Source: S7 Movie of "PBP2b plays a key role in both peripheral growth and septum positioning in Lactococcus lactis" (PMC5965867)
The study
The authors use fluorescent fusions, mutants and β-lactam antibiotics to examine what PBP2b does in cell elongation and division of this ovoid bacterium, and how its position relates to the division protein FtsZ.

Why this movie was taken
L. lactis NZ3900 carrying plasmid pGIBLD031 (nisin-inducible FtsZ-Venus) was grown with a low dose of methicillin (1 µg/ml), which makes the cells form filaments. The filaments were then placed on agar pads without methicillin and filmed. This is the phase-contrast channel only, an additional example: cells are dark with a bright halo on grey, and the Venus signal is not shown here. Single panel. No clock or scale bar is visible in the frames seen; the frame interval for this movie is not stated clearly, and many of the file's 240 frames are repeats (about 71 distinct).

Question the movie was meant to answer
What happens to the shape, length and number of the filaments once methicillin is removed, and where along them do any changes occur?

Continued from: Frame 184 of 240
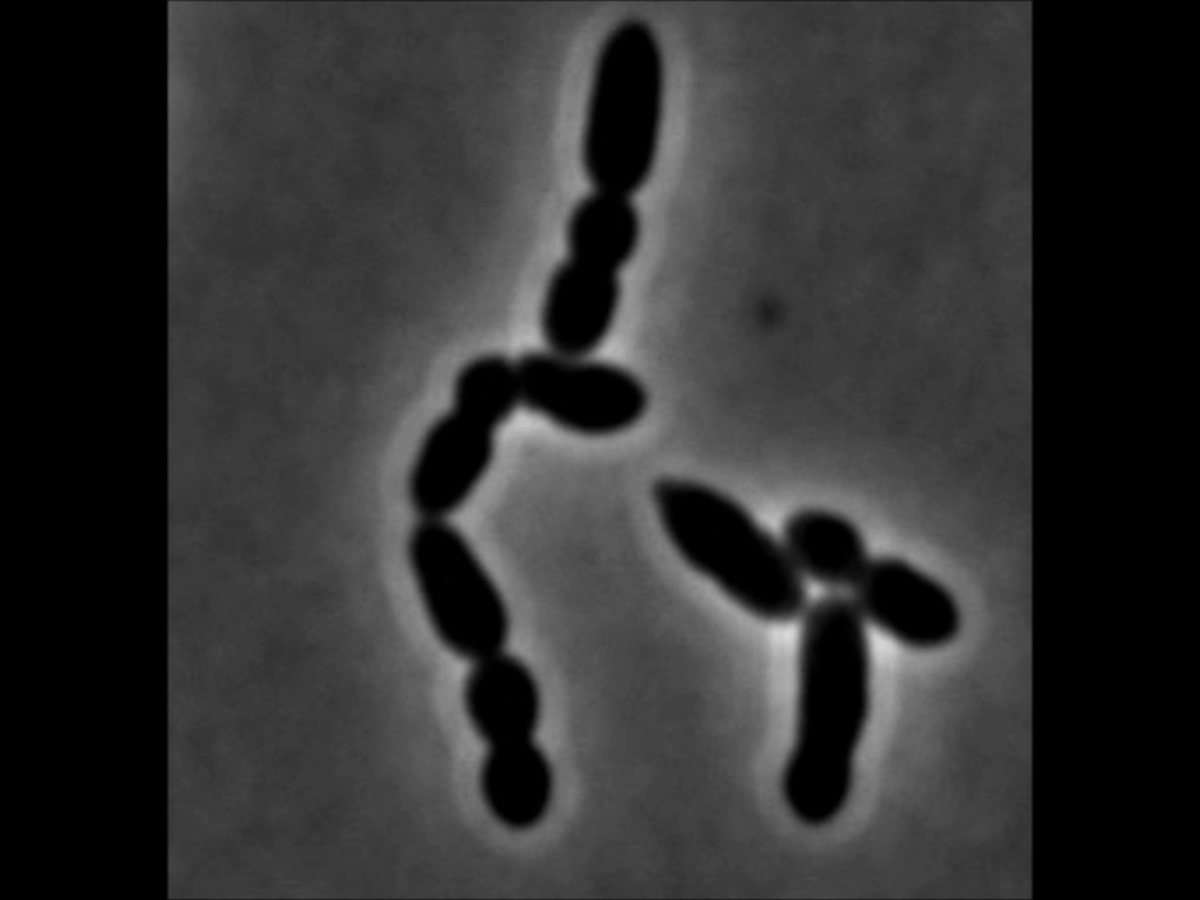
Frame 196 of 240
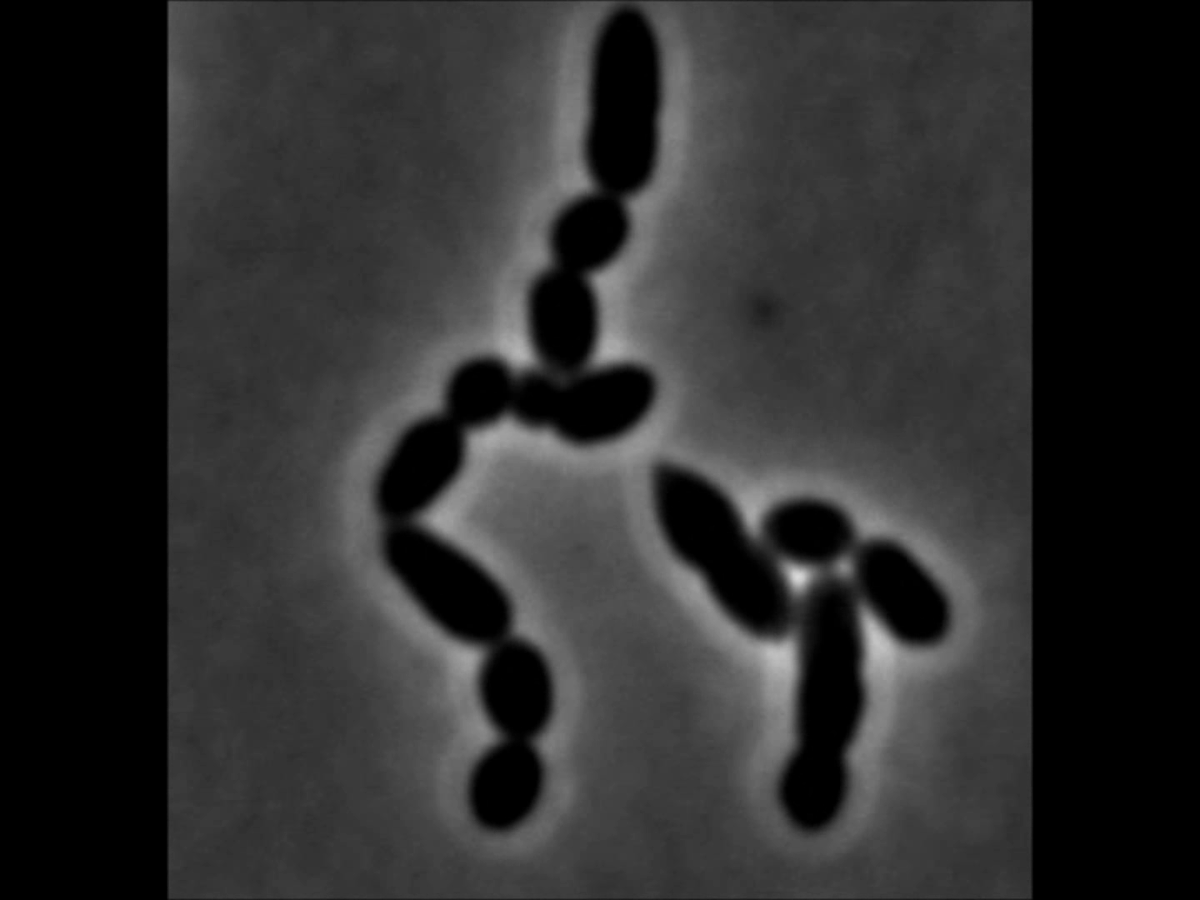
Septation has finished or nearly finished at three more sites, making thirteen compartments. In both chain end cells the second site, previously a broad neck, is now a thin link, so each end cell's paired sites have both completed, one after the other. One half of the original middle cell has closed too. Most of these new products approach the ovoid form, about 1.2–1.7 times as long as wide, with one still about twice as long.

Slower cells are following. The tapered cell's shallow dents are now a definite two-sided notch near mid-length, favouring septal synthesis over uneven wall growth. The first-cut daughter's neck is tighter, and the middle cell's other half is pinched very unequally, with its outer segment swung the opposite way. The chain's longest segment shows only a faint waist.

The longer segments gained roughly 6–12%, so elongation continues. One link between old daughters folds from just over 50° to about 80°, probably as growth pushes against incompletely split wall.

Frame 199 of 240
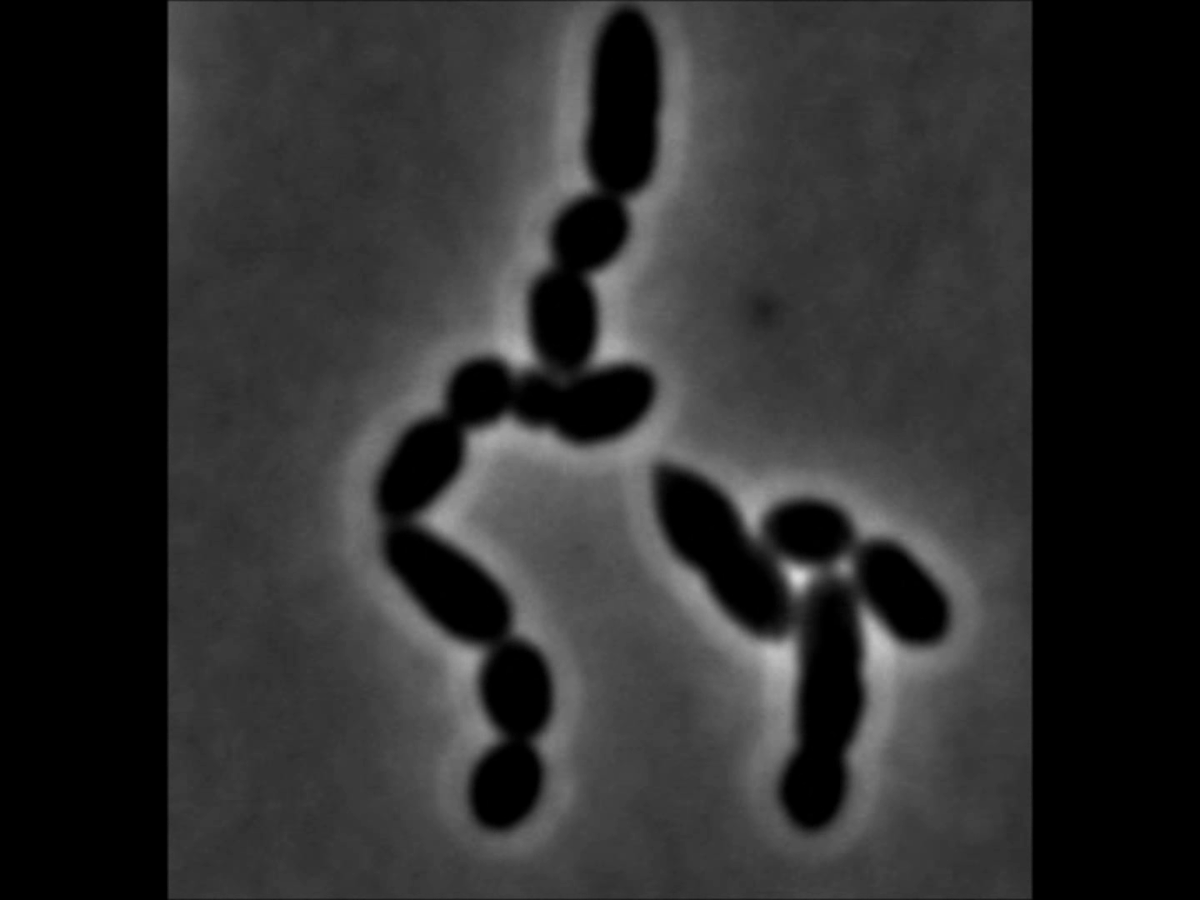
None of the thirteen compartments has visibly grown, constricted further or moved. The tapered cell's mid-length notch, the first-cut daughter's neck near its free end and the very unequal pinch in one half of the chain's former middle cell are all as deep as before, and the links between daughters keep the same angles. Cells at such different stages would not all halt together, so these frames are most likely repeats of one exposure and give no evidence that septation or elongation has paused.

The held state shows that return to the ovoid form is still uneven. The newest products are already short, while the chain's longest segment remains nearly three times as long as wide with only a faint waist, which cannot yet be called a division site. All cells keep their dense cytoplasm, including at the half-closed necks, so there is still no sign of lysis.

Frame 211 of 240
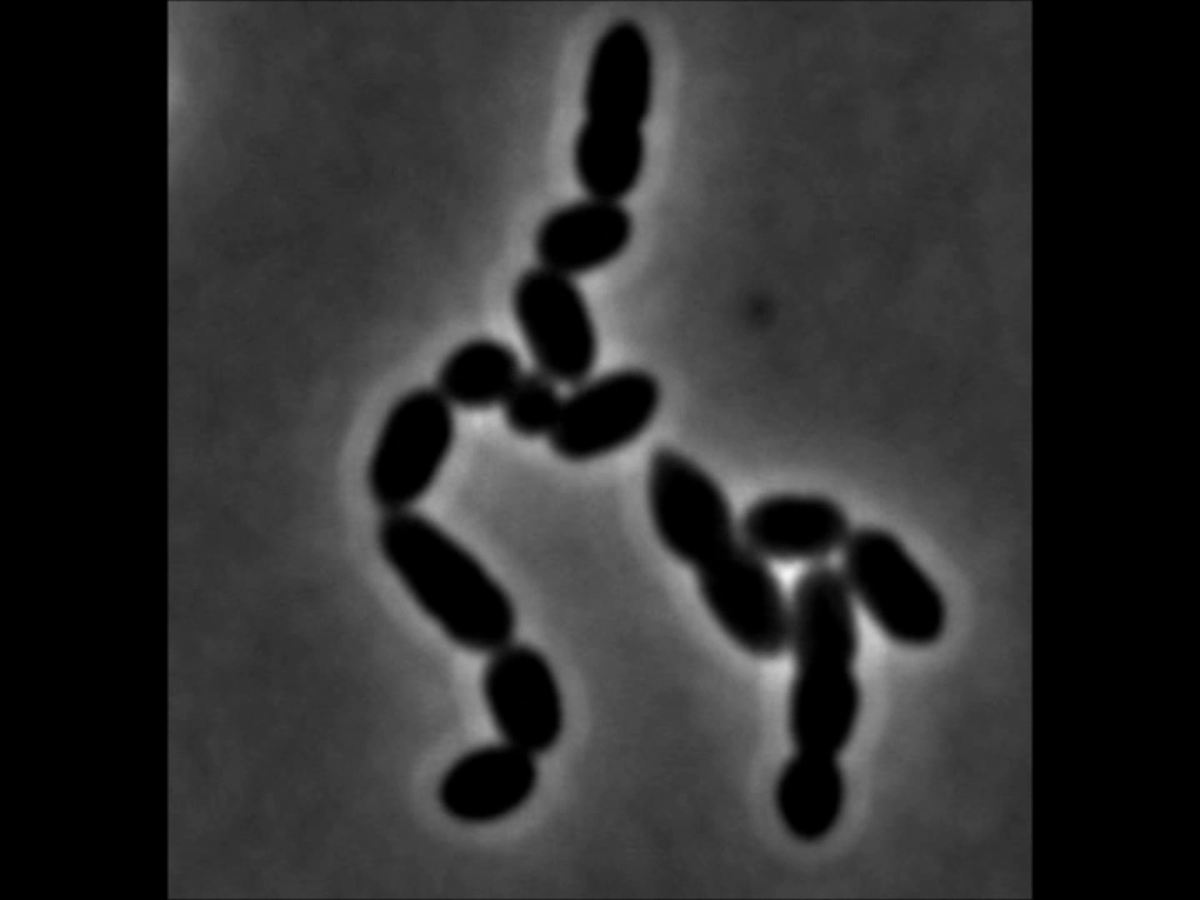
More of the long segments are now dividing, and two more septa have closed or nearly closed, bringing the count to fifteen compartments. The chain's longest segment, which had only a faint waist, now has a definite notch on both sides, so that waist was probably a pending division site. In the bent group, the first-cut daughter's neck near its free end is down to a thin link, and a second notch is now clear in its longer remainder: another cell using two sites out of step. The tapered cell's neck is narrower, though its old pole stays pointed. One segment in the lower half of the chain is still undivided, over two and a half times as long as wide with no clear notch.

The very unequal pinch in the former middle cell has nearly closed, leaving a small round product; whether it holds a chromosome cannot be seen. Most undivided segments lengthened by roughly 5–10%, so elongation continues; the longest segment did not measurably lengthen, although a focus shift blurs that comparison. At the chain's lower end, the terminal daughter swung from about 30° to about 80°, probably pivoting on partly split wall.

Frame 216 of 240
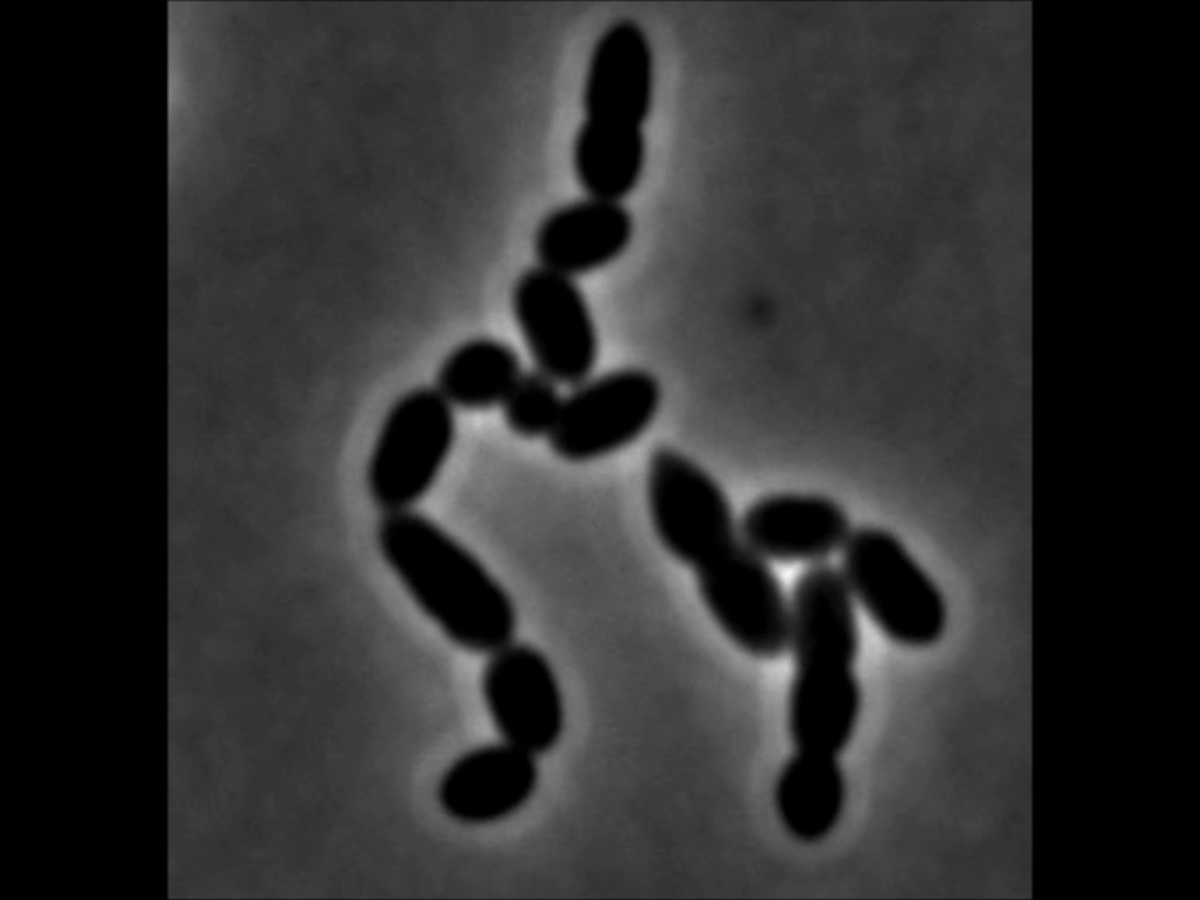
None of the fifteen compartments has visibly grown, constricted further or moved. The notch in the chain's upper end segment, the tapered cell's neck and the second notch in the first-cut daughter's remainder are all as deep as before, and the angles between attached daughters are unchanged. Such unsynchronised cells would not all stop at once, so these frames most likely repeat one exposure and give no evidence that septation or elongation has paused.

The held state shows that recovery of the ovoid form is incomplete. The long segment in the lower half of the chain still has no clear notch, whereas the similarly long upper end segment has begun to constrict. That fits local readiness of the division machinery, as well as length, setting when each site starts. All cells keep their dense cytoplasm, with no sign of lysis.

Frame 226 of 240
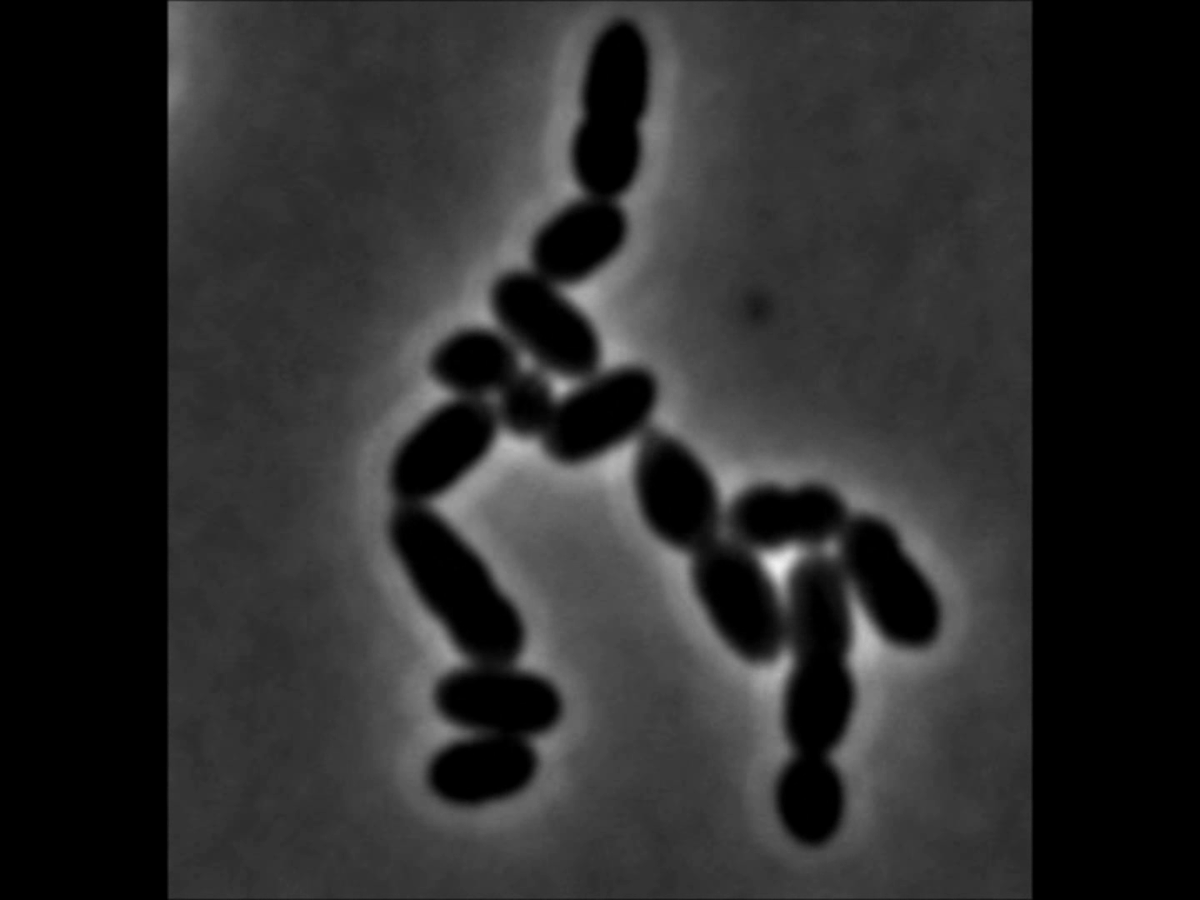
The tapered cell has finished or nearly finished dividing, making sixteen compartments: its neck is now a thin link, so septal synthesis has probably closed the site, while its old pole remains tapered but looks blunter where it now meets a neighbour's pole. New sites are opening elsewhere. The lower half's long, previously unnotched segment has gained about 6% in length and now has shallow indentations on both sides, off-centre. In the bent group, one short sister is clearly notched near its middle and the other dented mainly on one side. So even fairly short cells are starting further divisions, while the chain's upper end segment keeps a broad neck.

Daughters are also rearranging. The next-to-last cell in the chain's lower half has swung about 65° to lie alongside the terminal one, and the cell above the long segment has slid off its neighbour's pole. Hydrolases have probably split much of those links, letting growth push the cells past each other. The small round product has not measurably enlarged and looks paler; its sharpness also changed, so this may be focus rather than lost cytoplasm.

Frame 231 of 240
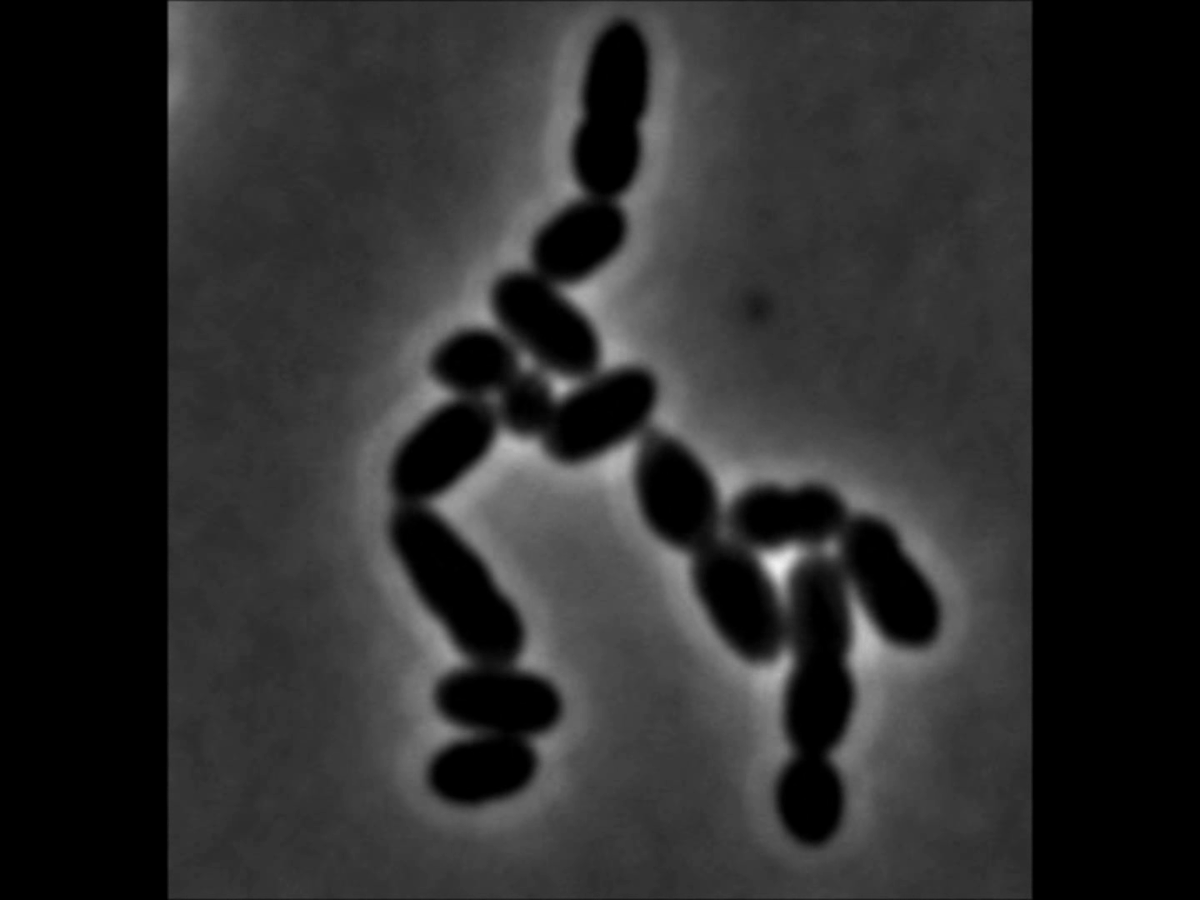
None of the sixteen compartments has visibly grown, constricted further or moved. The notch in the short sister of the bent group, the broad neck in the chain's upper end segment and the off-centre indentations of the lower long segment are all as deep as before. The daughters that had slid alongside one another also hold their positions. Sites at such different stages would not all stop together, so these frames most likely repeat one exposure and give no evidence that septation, elongation or wall splitting has paused.

The small round product is still slightly paler than most cells, but so is the crowded inner part of the first-cut daughter's remainder, which is still joined through a broad neck to a dark half. That favours a difference in focus or crowding over loss of cytoplasm, although phase contrast alone cannot show whether the small product is viable.

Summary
*L. lactis* builds its wall near mid-cell by peripheral insertion, which lengthens the cell, and septal synthesis, which divides it. Methicillin probably stalled mainly the septal part. No clock is shown, so times are frame numbers; the file holds sixteen distinct exposures, each held for fifteen frames, so the still intervals are repeats. At frame 1 there are two dense, undivided filaments. By frame 19 the longer one has lengthened; by 31 its existing narrowing is constricting, and by 49 that site is nearly closed while another starts. Five compartments are visible by 78, seven by 166, ten by 184, thirteen by 196 and sixteen by 226. Septal activity, probably by PBP2x, thus returned while side-wall synthesis, probably involving PBP2b, continued. Combined cell length rose about 3.7-fold while compartments increased eightfold, so mean length roughly halved. Daughters stayed linked, folded, and in places slid past each other as hydrolases probably split their septa. No lysis was evident.

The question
The movie clearly answers what happens to shape and number: after methicillin removal, two filaments are cut into about sixteen shorter compartments, many of them ovoid (frames 1, 78, 196, 231). Cells keep elongating, but division outpaces it. Recovery is incomplete: at 231 a few segments are still about three times as long as wide, all with some notch.

Location is answered partly. Constrictions form at several places, some off-centre, often successively and sometimes two in one cell (49, 61, 166–196). Phase contrast alone does not show FtsZ, but the paired fluorescence recording of these cells (Movie S8) does for the longer filament. About five FtsZ-Venus bands are there at the start; the first two constrictions form at two of them and the band then leaves each neck, while the others sit within the future daughters. The shorter filament lacks detectable Venus. Another filament in the same study (Movie S5) also divides at several places. Where new wall enters is not shown, and closed septa are inferred from thin links. Without filaments kept on methicillin or a known frame interval, rates and dependence on drug removal cannot be judged.

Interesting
1. Paired sites in one cell closed out of step (166–196), although both already carried FtsZ-Venus bands by 136–151. In the upper end cell, the site that closed first had also nearly lost its band by 166. A ring alone therefore does not set the timing; unequal recovery of active septal enzyme is a guess. Imaging labelled PBP2x with a fluorescent D-amino acid would test it.

2. The tapered old pole became slightly sharper: its width near the tip fell by roughly 15% between 1 and 106 while the cell body behind it widened, and the opposite chain's free pole showed no such sharpening. It looked blunter again by 226. A small inert tip may have persisted while newer wall behind it widened. Confidence is moderate for the change, low for the mechanism, since focus may contribute. Pulse-chase wall labelling before drug removal would show whether the tip is old.

3. A very unequal division left a small round product that did not measurably enlarge between 211 and 226 while most neighbours lengthened. It may lack a chromosome if the septum formed away from nucleoids. The asymmetry is clear; lack of DNA is speculative, and its growth was followed over one step only. A live nucleoid marker and longer filming would test this.

